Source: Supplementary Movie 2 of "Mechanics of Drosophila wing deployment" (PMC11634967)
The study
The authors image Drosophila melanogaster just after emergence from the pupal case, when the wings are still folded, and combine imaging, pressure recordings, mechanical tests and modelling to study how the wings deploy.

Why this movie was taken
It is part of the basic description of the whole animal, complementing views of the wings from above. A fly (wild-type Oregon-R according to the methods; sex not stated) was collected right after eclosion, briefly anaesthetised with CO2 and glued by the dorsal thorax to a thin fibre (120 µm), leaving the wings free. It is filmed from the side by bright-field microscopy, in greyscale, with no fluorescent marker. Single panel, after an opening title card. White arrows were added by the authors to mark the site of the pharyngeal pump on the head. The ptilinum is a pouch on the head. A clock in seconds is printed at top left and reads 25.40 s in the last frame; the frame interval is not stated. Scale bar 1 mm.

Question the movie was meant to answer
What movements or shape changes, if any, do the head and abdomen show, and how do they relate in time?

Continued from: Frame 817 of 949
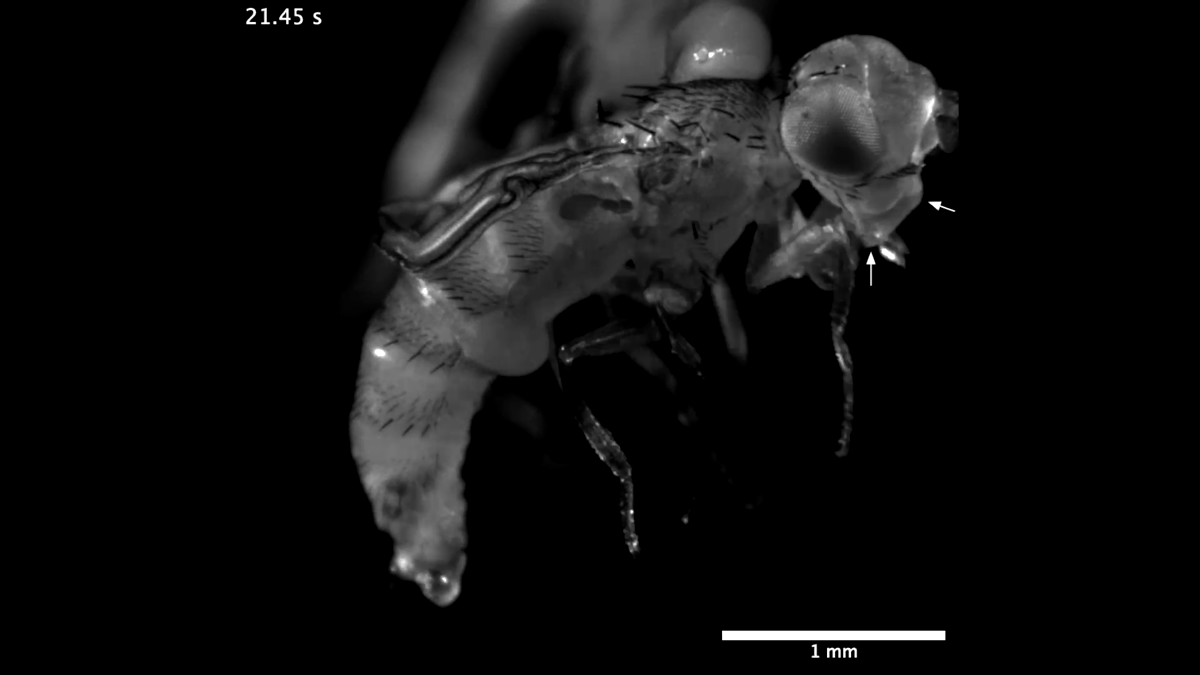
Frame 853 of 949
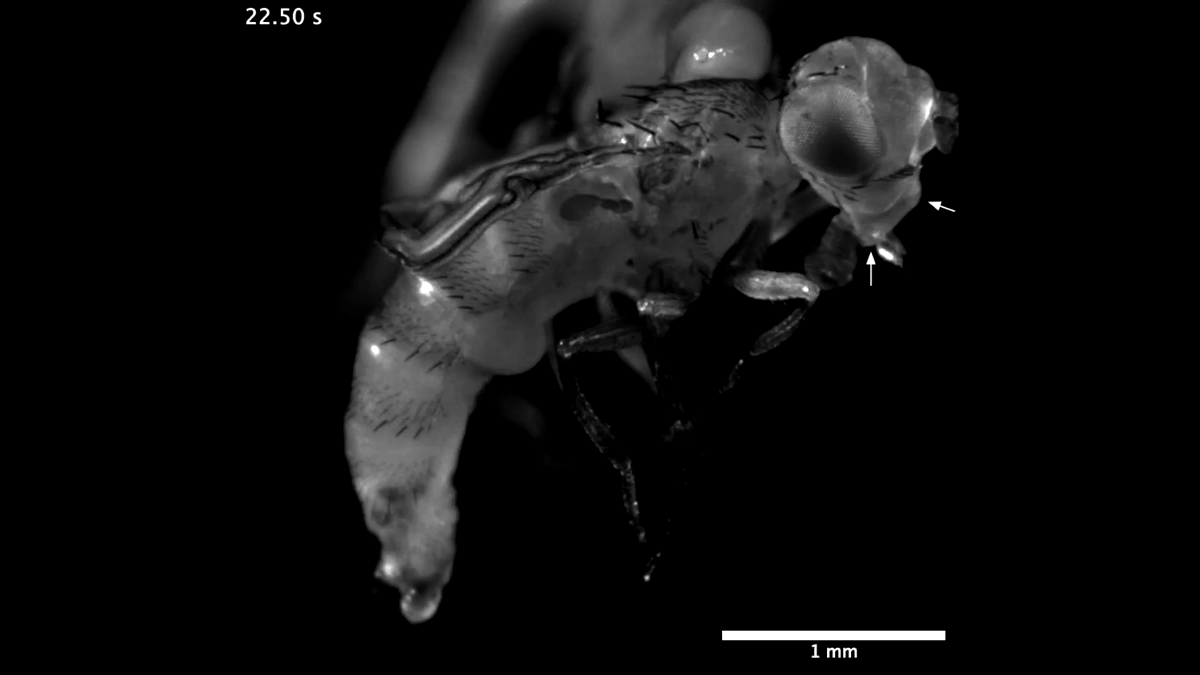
The abdominal muscles finish the latest shortening at about 21.65 s and then let go, so the rear half unbends and lengthens again. The tip moves smoothly away from the legs while the rear abdomen gains about 0.1 mm by 22.50 s and the terminal knob stands out more clearly. The ring-like patch ahead of it moves a little under half as far, so the terminal segments share the extension with those in front, probably as longitudinal muscles relax against internal pressure. This shortening lasted about a second and, unlike the previous one, was not held.

The soft front of the head sinks by about 0.013 mm as the abdomen extends, and the front belly bulge recedes slightly. Both are what a return of fluid to the lengthening abdomen would produce, though they do not measure pressure.

A middle leg swings across the thorax by 21.60 s and drops by 21.95 s, as a foreleg reaches up past the mouthparts and then folds. The abdomen continues extending after the legs settle, again showing separate tempos. The clypeus makes one deep stroke at 22.04 s, in the middle of the extension, and recovers while the abdomen is still moving.

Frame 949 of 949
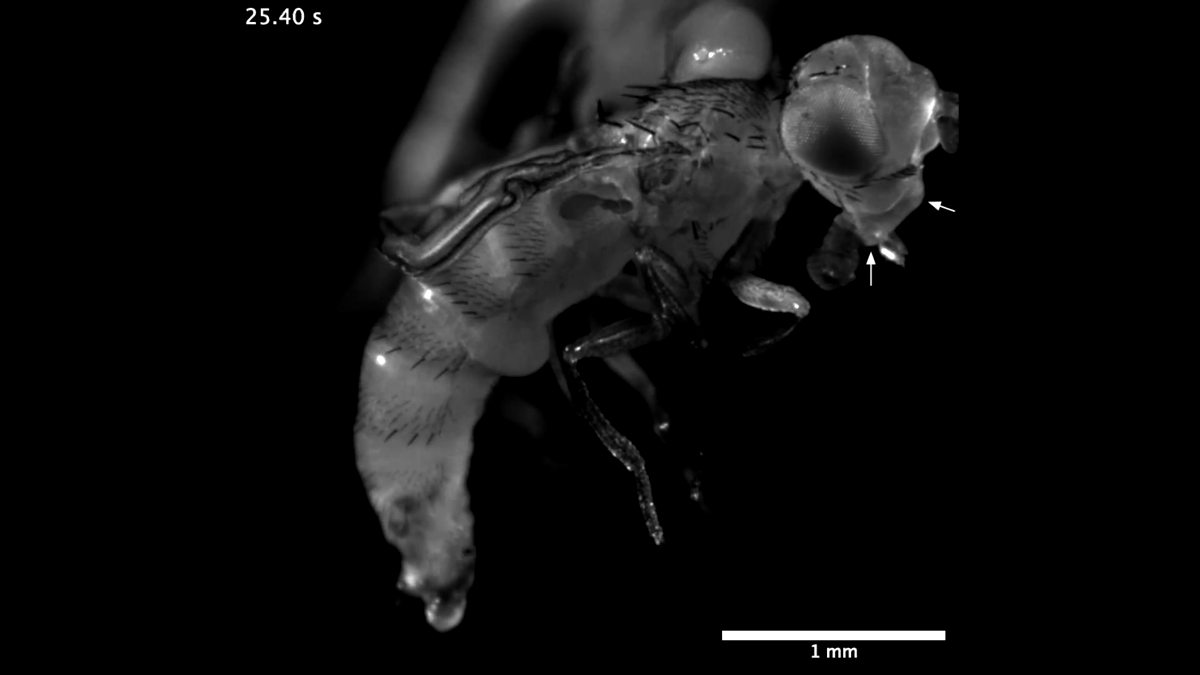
The abdominal muscles hold the unbent posture for more than two seconds, then begin another forward curl. From 22.50 to 24.90 s the rear half is almost still apart from about 0.03 mm of slow lengthening; by 25.40 s the tip has swung about 0.1 mm toward the legs with only slight shortening. The small dark spot appears at the belly edge near the tip, so bending with a slight roll explains this better than telescoping, probably through belly-side muscle shortening. The near-side legs have been quiet since about 23.00 s, so struggling is unlikely.

The pharynx pumps on through the hold, with clypeal strokes at 22.70, 23.48, 24.14 and 24.86 s. Between strokes the clypeus becomes progressively fuller.

The soft front of the head also bulges by about 0.02 mm, most of it before the curl begins. With abdominal length and girth nearly constant, a squeeze of the rear is not the obvious cause. Air added by successive strokes could contribute, as could rising muscle tone that does not change shape. The wing remains folded, so the fly is raising or redistributing pressure, at most, without yet expanding it.

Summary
A newly emerged fly works as a soft hydraulic body. In other work, pharyngeal muscles pump air into the gut while abdominal muscles compress the body cavity, and the raised hemolymph pressure opens the wings before the cuticle hardens. Both motor programmes run here. The clypeus snapped inward 37 times in 25.4 s, about 1.5 strokes per second (interval 0.68 ± 0.08 s). Each stroke moved it about 0.017 mm, lasted about 0.2 s and had a slower recovery. The abdominal muscles worked over seconds. They swung the rear forward at 1.05–1.25 s, shortened it by 0.16 mm near 2.35 s, held a gentle curl until about 11.7 s, and released it until 15.5 s. They then curled and shortened the rear by up to 0.25 mm (20%) at 16.35–17.45 s and held most of this until 19.6 s. Re-extension, a brief third shortening near 21.65 s, another extension and a new curl at 25 s followed. When the rear shortened, its middle widened slightly and the front belly bulge projected further. The soft front of the head rose and fell by up to 0.04 mm. The wing stayed folded, as expected for a record of only 25 s.

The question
Yes, for movements and their timing. The head shows a regular pump at the arrowed clypeus (compare frames 361 and 365, or 587 and 589). The abdomen bends, shortens and re-extends (frames 641, 685, 753, 787). The two overlap in time but run on separate tempos: strokes continue at nearly the same rate through abdominal holds, shortening and release, and abdominal speed does not vary with stroke phase. The front of the head, where the ptilinum lies, shows a small ripple at the pump tempo on top of slow changes that tend to bulge as the abdomen shortens and flatten as it extends. This fits hemolymph pushed forward, but pressure itself and the amount of air swallowed are not recorded.

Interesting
The front of the head behaves like a slow pressure gauge. It bulged by about 0.04 mm from 3 to 11 s, flattened as the curl was released, and bulged again with the later contraction. I am moderately sure that it tracks abdominal tone; slight head turning could contribute. It also rose from 22.5 to 24.9 s while the abdomen was almost still, so swallowed air may add to it. Filming the head while recording pressure, with the mouth blocked or open, would separate the two.

The pump kept its beat whatever the abdomen did. Separate rhythm circuits under a common trigger would explain this, and bursicon neurons, which have a command role in post-eclosion behaviour (PMC5500141), are candidates. I am fairly sure of the independence in this fly, less so of its cause. Silencing or activating those neurons while tracking both movements would test it.

The rear shortened without narrowing, and the shortening was shared by several segments. Longitudinal muscles telescoping a fluid-filled abdomen would do this, although defecation or posture could look similar. My confidence is moderate. Segment tracking from two views, with pressure recorded, would show whether each bout is a pressure stroke.

